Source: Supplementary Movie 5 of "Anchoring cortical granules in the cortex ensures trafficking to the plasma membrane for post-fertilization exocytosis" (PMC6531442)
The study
Cortical granules are vesicles of about 200 nm that release ovastacin, an enzyme that cuts the zona pellucida protein ZP2 after fertilization. The authors film single granules in living eggs and ask what MATER, a protein of the subcortical maternal complex, and myosin IIA do in granule behaviour.

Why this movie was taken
It shows the mutant half of a comparison; a matching movie shows an egg from a Mater heterozygous female. Here the egg is from a Mater null female expressing ovastacin-mCherry (marks cortical granules). The zona was removed and the egg was stimulated with SrCl2 to trigger exocytosis. CellMask dye labels the plasma membrane. Instant TIRF-SIM images only about 120 nm next to the coverslip and does not show direction of movement in depth. Left: merge, membrane green, granules red. Right: ovastacin-mCherry alone, grayscale. One frame per second, 50 frames, clock 0 to 49 s. Scale bar 2 µm.

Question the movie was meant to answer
Without MATER, how many granule signals are seen at the plasma membrane, how long does each stay, and do their position or brightness change?

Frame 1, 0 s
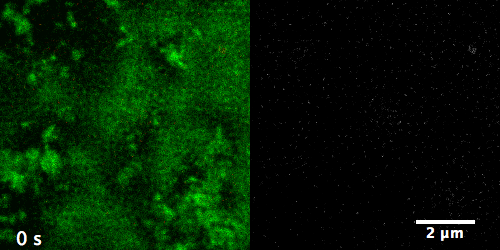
The mouse egg keeps its cortical granules in the actin-rich cortex just under the plasma membrane. At fertilization, calcium rises drive SNARE-dependent fusion, and the released ovastacin cuts ZP2 so that further sperm cannot bind. SrCl2 stands in for the sperm by inducing calcium oscillations. To fuse, a granule must first reach the membrane and be held there. The experiment asks whether MATER, in the subcortical complex, and the motor myosin IIA contribute to that step, here by removing MATER.

At the start, this Mater null egg has almost no granules within about 120 nm of the coverslip. Ovastacin-mCherry forms one faint, compact cluster, about 0.2 µm wide, over a stretch of evenly labelled membrane. Two broad hazes, beneath the middle of the patch and near folded membrane, rise only just above background and are probably granules lying slightly too deep. The membrane itself is within reach across much of the area, so its absence cannot explain the scarcity everywhere. CellMask is uneven, with brighter clumps that are probably microvilli or folds and dark gaps where the membrane likely lifts away from the glass.

One frame cannot say whether other granules lie deeper still, have already fused, or are naturally sparse in this patch, as they are over the spindle in normal eggs. Nor can it show whether the faint cluster is arriving, held or leaving.

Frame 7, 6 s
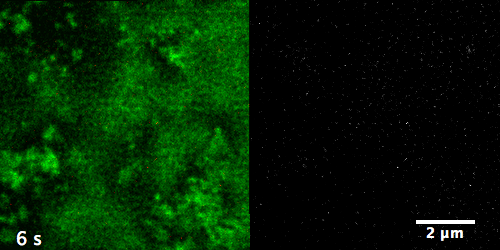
A granule-sized amount of cargo comes within reach of the membrane for only a few seconds and then goes. Ovastacin-mCherry gathers as a faint haze at 3 s, beside small membrane clumps at the edge of a CellMask-poor gap. It brightens in place through 4 and 5 s and is back near background at 6 s. A granule probably approached the cortex without being held, as expected if anchoring fails without MATER. But it could instead have fused and lost its cargo, and a single visit cannot separate the two. At 5 s the signal is about 0.35 µm wide, the apparent width of the stationary single spots in the matching heterozygous egg, so one faint, slightly deep granule is enough to explain it.

The first cluster flickers near the noise but keeps its position, so some cargo does stay longer. The membrane barely rearranges, which argues against the whole cortex shifting in depth. Seeing ovastacin here also shows that the gap's edge, at least, is not wholly out of range.

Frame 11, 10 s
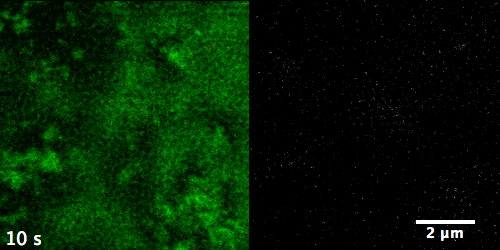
Ovastacin cargo returns to the spot beside the gap where it appeared a few seconds ago, and again does not stay. Ovastacin-mCherry is near background there at 7 s, regathers as a haze at 8 s, peaks as a compact cluster at 9 s and is mostly gone at 10 s. The return makes a single fusion that emptied one granule a less complete explanation. More probably, one granule hovers just below the membrane, moving in and out of reach without being secured, though a second granule following a fused one would look the same.

CellMask detail softens only slightly at 10 s, too little for defocus alone to explain a loss this large. Broader, very faint ovastacin hazes beneath the middle of the patch and near the folded membrane are also visible then, probably from deeper cargo. The first cluster persists but has slid about 0.3 µm since 6 s while the membrane clumps stayed put. Loss of MATER therefore does not make every signal brief, but even this longer-lived one is not fixed in place.

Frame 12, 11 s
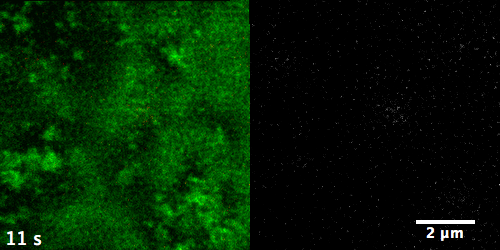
Ovastacin cargo now gathers more compactly beneath the middle of the patch, under fairly evenly labelled membrane. The broad ovastacin-mCherry haze seen there at 10 s has brightened and narrowed to a patch about 0.7 µm wide. That is still much wider than a 200 nm granule, so it is more likely a blurred granule below the membrane, or a few together, than one docked granule. It has probably moved a little closer, since membrane sharpness changes too little to account for the tightening.

Beside the gap, ovastacin remains only a weak scatter, so defocus probably does not explain its earlier loss, which fits cargo withdrawing or fusing. The haze near the folded membrane is also faint. The first cluster is weak but still distinct, about 0.4 µm from where it began, so it has lasted 11 s without being fixed. Without MATER, cargo still gets near the membrane here, but nothing yet shows it being firmly held.

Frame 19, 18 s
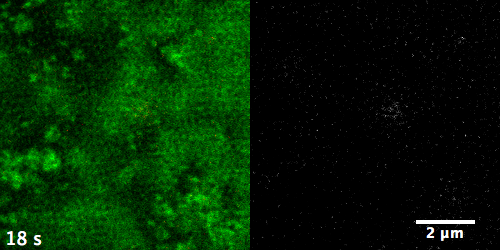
Ovastacin cargo keeps coming into and out of reach at the same few places, which makes vertical hovering of a few unsecured granules more likely than a series of fusions. Beside the gap, ovastacin-mCherry forms a patch again at 12 s, thins by 14 s, then gathers at 16 s and more strongly at 17 s before fading at 18 s. Beneath the middle it is nearly lost at 12 s, stays weak, then returns at 18 s. A fused granule could not refill, and fresh granules would have to reach the same spots repeatedly.

The two sites peak a second apart, so a field-wide focus shift cannot explain the exchange. The cargo beside the gap also wanders sideways by about 0.4 µm, so it is confined only loosely, perhaps by the cortical actin mesh.

Meanwhile the membrane itself is changing. CellMask in the dark gap climbs from about 0.6 to nearly three quarters of the field average, as if the lifted membrane is settling toward the glass. It does so over many seconds and hardly changes where the granules flicker, so it does not explain their rapid exchange.

The haze near the folded membrane also waxes and wanes. The first cluster is compact again at 17 and 18 s but about 0.5 µm from its starting place, so it is long-lived without being fixed.

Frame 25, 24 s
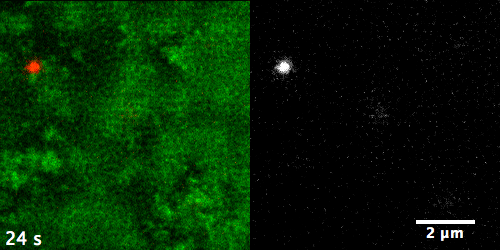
A granule beside the gap now comes much closer to the membrane than any cargo so far. Ovastacin-mCherry gathers there from 20 s, peaks weakly at 21 s and dims by 23 s without disappearing, then jumps within one second to a compact, intense spot at 24 s. TIRF excitation falls steeply with depth, so a short step toward the glass probably explains the jump. The other cargo does not brighten similarly, which rules out a general focus change. Fusion could also place cargo nearer the glass, but mCherry is fairly insensitive to pH and no spreading is visible yet. Arrival alone does not show docking.

The middle haze is lost at 19 s and returns by 23 to 24 s, about 0.4 µm from its place at 18 s. The spot beside the gap has moved about 0.4 µm since 17 s, which brings it back close to where it lay at 12 to 13 s. CellMask landmarks stay fixed, so the cargo wanders back and forth beneath a stable membrane, as a loosely linked granule would. A shared local flow is possible but not needed. The gap's slow gain in CellMask has nearly levelled off before the jump, so settling membrane is unlikely to be its cause.

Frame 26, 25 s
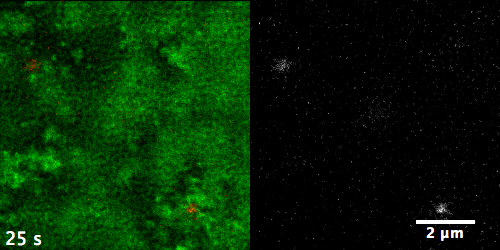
The granule beside the gap is not held after its closest approach: within one second ovastacin-mCherry falls from an intense, compact spot to a weak haze centred on almost the same place. A brief flash and rapid dimming can also mark exocytosis, but the remaining haze resembles the one seen before the jump and shows no obvious outward spread. More probably, the granule dropped back to its usual depth. At one frame per second, fast or partial release could still be missed, and renewed brightening here would favour withdrawal.

Meanwhile, cargo near the folded membrane condenses from a faint haze into a compact, brighter spot about 0.3 µm away, probably because a granule has come closer to the membrane. The middle cargo stays faint and diffuse. These separate changes, with CellMask nearly constant, rule out a uniform focus shift and suggest that granules approach the membrane independently. Without MATER, closeness alone does not secure a granule, though whether MATER normally does so needs the heterozygous egg.

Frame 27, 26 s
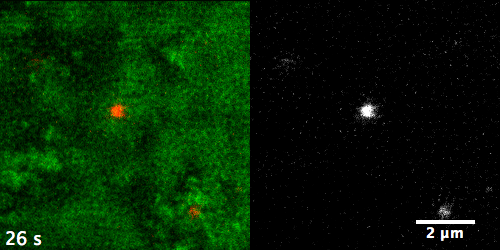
The middle cargo now makes the closest approach seen in this egg. Ovastacin-mCherry there jumps within one second from a diffuse haze to the brightest spot so far, about 0.3 µm from the haze's centre. A small step up into the steep TIRF field probably explains this, as it did beside the gap. The spot is about 0.4 µm wide, close to the stationary spots in the matching heterozygous egg, so a single granule is enough to explain it. Several granules together, or cargo just starting to spread after fusion, cannot be excluded while the display is saturated; the next seconds should help separate these.

Beside the gap, ovastacin dims further, whereas near the folded membrane the spot is slightly brighter than a second ago, having moved only about 0.1 µm. A uniform focus change cannot dim one site while brightening two others. The granules therefore still move independently in depth. Two of the close approaches have been brief, and the granule near the folds has so far stayed for a second; whether it or the middle one is held is not yet known. A very faint, small speck also appears away from the other sites, near the edge of view, too weak to interpret.

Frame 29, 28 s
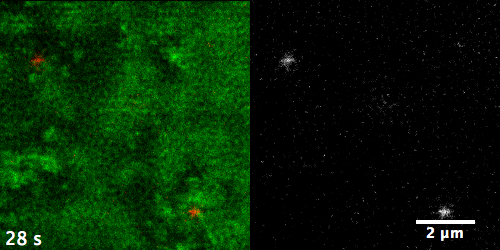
The middle granule is not held either: one second after its closest approach it has lost most of its signal. Ovastacin-mCherry falls from an intense spot to a weak haze about 0.4 µm away at 27 s, and by 28 s it is fainter still. The granule most likely dropped deeper while shifting sideways. Fusion remains possible, because soluble cargo could disperse within a second and leave no visible spreading; the haze would then be a neighbouring deeper granule or retained cargo.

Beside the gap, ovastacin regathers over both seconds into a patch centred within about 0.1 µm of the 26 s haze. This renewed brightening supports withdrawal rather than complete fusion after the 24 s flash, although a replacement granule is still possible.

A further ovastacin spot appears at 27 s beneath the even membrane close to the edge of view, distinct from the first cluster about 0.9 µm away, and is gone at 28 s. This is a very brief visit or, less likely, a fast fusion; one frame cannot tell.

Near the folds, the spot is brighter than at 26 s and has stayed compact, within about 0.15 µm, since 25 s. This granule may be temporarily held or trapped, so loss of MATER need not make every visit equally brief, but three seconds is too short to call it docked.

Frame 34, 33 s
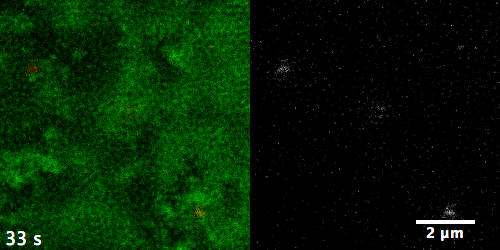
The granule near the folded membrane stays within reach for the whole interval, now about 8 s in all, but it is loosely held at best. Ovastacin-mCherry there is brightest at 29 s, then falls to less than half and shifts by about 0.2 µm by 33 s, as if the granule slides along and slightly away from the membrane. Bleaching is a weak explanation, because stationary granules in the matching heterozygous egg lose little signal over so few seconds.

Beside the gap and in the middle, cargo strengthens at 29 s, weakens by 31 s, recovers at 32 s and fades again at 33 s. This shared rhythm limits the earlier case for independent depth movement: a common change in cortex depth may contribute at these two sites, though the granule near the folds does not follow it. Sideways paths still differ, so one uniform flow is not enough.

Two other signals last a single frame: a patch under even membrane at 29 s, and a dot away from the other sites at 31 s. The dot is sharp and bright but only about 0.15 µm wide, less than half the apparent width of the other spots. It may be a much smaller carrier or an imaging artefact. The patch is probably a brief visit, or possibly very fast fusion. MATER loss leaves visits possible, but secure attachment remains unproven.

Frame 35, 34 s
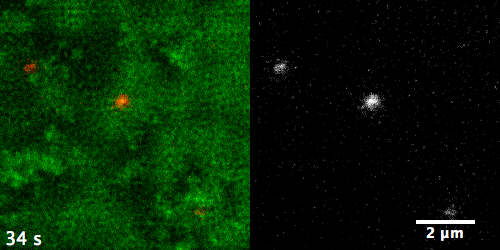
The middle granule again comes very close to the membrane, about 8 s after its first close approach. Ovastacin-mCherry jumps within one second from a wide haze to a compact, intense spot about 0.4 µm away. Little signal remains where the haze was centred, so the same cargo probably moved sideways while rising into the TIRF field. The strong return makes withdrawal more likely than complete fusion after the 26 s peak, although a second granule could have arrived.

Beside the gap, ovastacin tightens and doubles in brightness with a shift of only about 0.1 µm, while the granule near the folds stays almost unchanged in place and brightness. CellMask sharpness changes little, so a uniform focus change cannot explain two sites rising while the third holds steady. The granules probably sit on locally moving cortex or loose cytoskeletal links; myosin IIA could contribute, but is not visible here. Without MATER, a granule can still reach the membrane repeatedly; whether this visit lasts longer than the first is not yet known.

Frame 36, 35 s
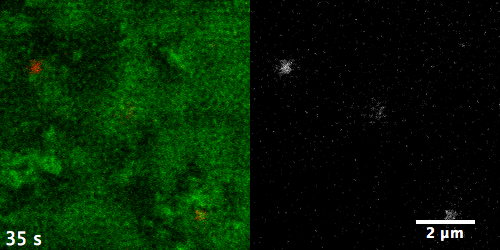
The middle granule again fails to stay: its second close approach, like the first, lasts a single frame. Within one second ovastacin-mCherry falls from an intense, compact spot to a weak, ragged haze about 0.4 µm away. Most likely the granule dropped deeper while moving sideways, repeating what it did after 26 s. Two such rise-and-fall cycles at nearly the same site suggest a granule that reaches the membrane but lacks a firm tether. Fusion is still not excluded, because soluble cargo could disperse between frames and leave a neighbouring, deeper granule as the haze.

Beside the gap, ovastacin stays similarly strong while shifting about 0.2 µm, and near the folds it regathers slightly, about 0.1 µm away. CellMask clumps remain distinct, so neither defocus nor bleaching explains a loss confined to the middle. Without MATER, a very close approach still does not secure this granule, though the granule near the folds shows that weaker contact can last longer.

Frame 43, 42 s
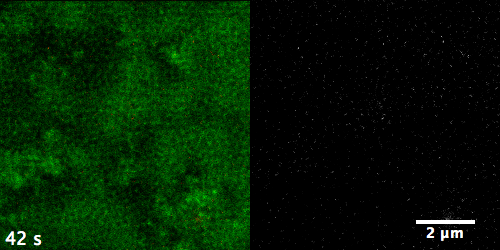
The granule beside the gap is lost abruptly after about 16 s continuously within reach, while the granule near the folds dims in steps but stays. Beside the gap, ovastacin-mCherry goes from strong at 35 s to background at 36 s and has not clearly returned by 42 s. Unlike the fall after 24 s, this one leaves no haze, which makes fusion with full cargo release a more serious possibility. No outward spread is visible, however, so a fast drop out of the TIRF field fits equally well.

The middle cargo brightens at 36 s as the other vanishes, which excludes a shared focus change, then thins at 37 s, is nearly gone by 38 s, and is only a barely detectable broad haze at 40 to 42 s.

Near the folds, the granule is still compact at 38 s, halves at 39 s and drops to about a third of its 38 s level by 40 s. It then stays there, in the same place and well above background, through 42 s. That makes about 18 s within reach without a break. It may have sunk a little deeper or lost part of its cargo; CellMask softens slightly at 39 s but sharpens again, so focus does not explain the lasting drop. Without MATER, one granule can thus remain near the membrane for many seconds, though not at constant brightness or depth.

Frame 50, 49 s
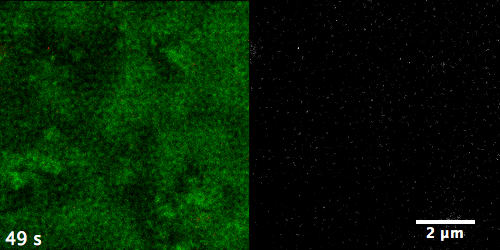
The granule near the folds remains within reach of the membrane to the end. Ovastacin-mCherry there recovers a little at 44 s, flickers, and is weaker but still present at 49 s, in nearly the same place throughout. It has now been visible without a break since 25 s, so this is the longest stay among the brighter signals here. Its brightness has fallen roughly eightfold from the peak, so it has probably drifted deeper or lost cargo in part, and close docking is not shown.

Beside the gap, a diffuse ovastacin haze appears at 43 s and again at 46 s, about 0.4 µm from where the bright granule vanished. The same granule may be hovering there, too deep to brighten, which weakens the case that it fused; a different granule is equally possible. A separate haze, about 0.7 µm farther out, is cut off by the edge of view at 47 to 49 s, so its stay cannot be timed. The middle haze sinks into noise while the membrane landmarks persist.

Over 49 s, this Mater null egg shows only a few cargo sites, with shifting and flickering signals. In the matching heterozygous egg, 10 to 16 comparably bright spots are present at any time and many stay in place throughout. The contrast fits weak anchoring without MATER, although it compares one small patch of each egg. Fusion is never unambiguous, and myosin IIA's role is untested here.

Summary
Cortical granules must reach the plasma membrane and stay there before calcium-driven, SNARE-dependent fusion can release ovastacin to cut ZP2. In this activated Mater null egg, few granules came within TIRF reach, and none was clearly secured. Weak hazes beneath the middle of the patch and near the folds were already present at 0 s, so some cargo waited just too deep. From 3 to 18 s, ovastacin-mCherry came and went mainly beside the CellMask-poor gap and in the middle, while the lifted membrane in the gap settled toward the glass. Closest approaches followed beside the gap at 24 s and in the middle at 26 and 34 s, each lasting one frame at peak brightness. Near the folds, a granule arrived at 25 s and stayed to the end at 49 s, dimming roughly eightfold. The gap signal vanished at 36 s and the middle by 38 s; weak hazes appeared later near the gap and at the edge of view. Hovering in depth explains most of this, but fusion was never shown or excluded.

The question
I count three main recurring sites, a faint small cluster, a late signal at the edge of view and brief one-frame signals at 27, 29 and 31 s, with a doubtful speck at 26 s. Sites may not equal granules. At most four brighter spots are present at once, and usually none or one. Early visits last 1 to 3 s. Later, cargo stays above background for about 16 s beside the gap (20 to 35 s), 15 s in the middle (23 to 37 s) and at least 25 s near the folds, but intense peaks last one frame. The faint cluster is detectable until about 45 s. Position and brightness both change: spots wander by 0.1 to 0.6 µm and flicker strongly, by up to eighteenfold within a second in the middle.

The matching heterozygous egg (Movie 4) has 10 to 16 spots above the same display level, many present throughout and moving little. Granules there keep most of their brightness for 49 s. This supports a role for MATER in holding granules at the membrane, as reviewed from the published work (PMC8446563), which also reports that cortical actin is not cleared in Mater null eggs. Uncleared actin could therefore also keep granules away. One small patch per egg, with display scaling unknown, cannot measure the effect or separate these causes.

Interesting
The middle cargo twice brightens within one second, at 26 and 34 s, about 0.4 µm apart, and shifts sideways as it fades. It could be one granule on a slack actin link or two granules taking turns. The jumps are certain, their cause is not. Faster imaging with two TIRF depths, with and without myosin II or actin inhibitors, would test this.

The gap cargo disappears between 35 and 36 s, leaving no haze. Fusion is possible, but withdrawal seems likelier: weak haze reappears 0.4 µm away at 43 and 46 s, and whole null eggs (Movie 8) keep most of their ovastacin for 100 min, while heterozygous eggs (Movie 7) lose most of theirs. A pH-sensitive ovastacin tag, or a lectin that labels released granule contents, would decide.

The membrane flattens before the brightest visits. CellMask in the gap rises from 0.4 to nearly 0.8 of the field average, mostly between 9 and 19 s, and clumps, probably microvilli, lose contrast steadily. The egg may be settling on the glass, or microvilli may retract after activation. The change is clear, its cause is not; bleaching could add to the lost contrast. Closer contact could also help bring granules into reach. An ezrin or actin reporter in eggs with and without SrCl2 would test it.

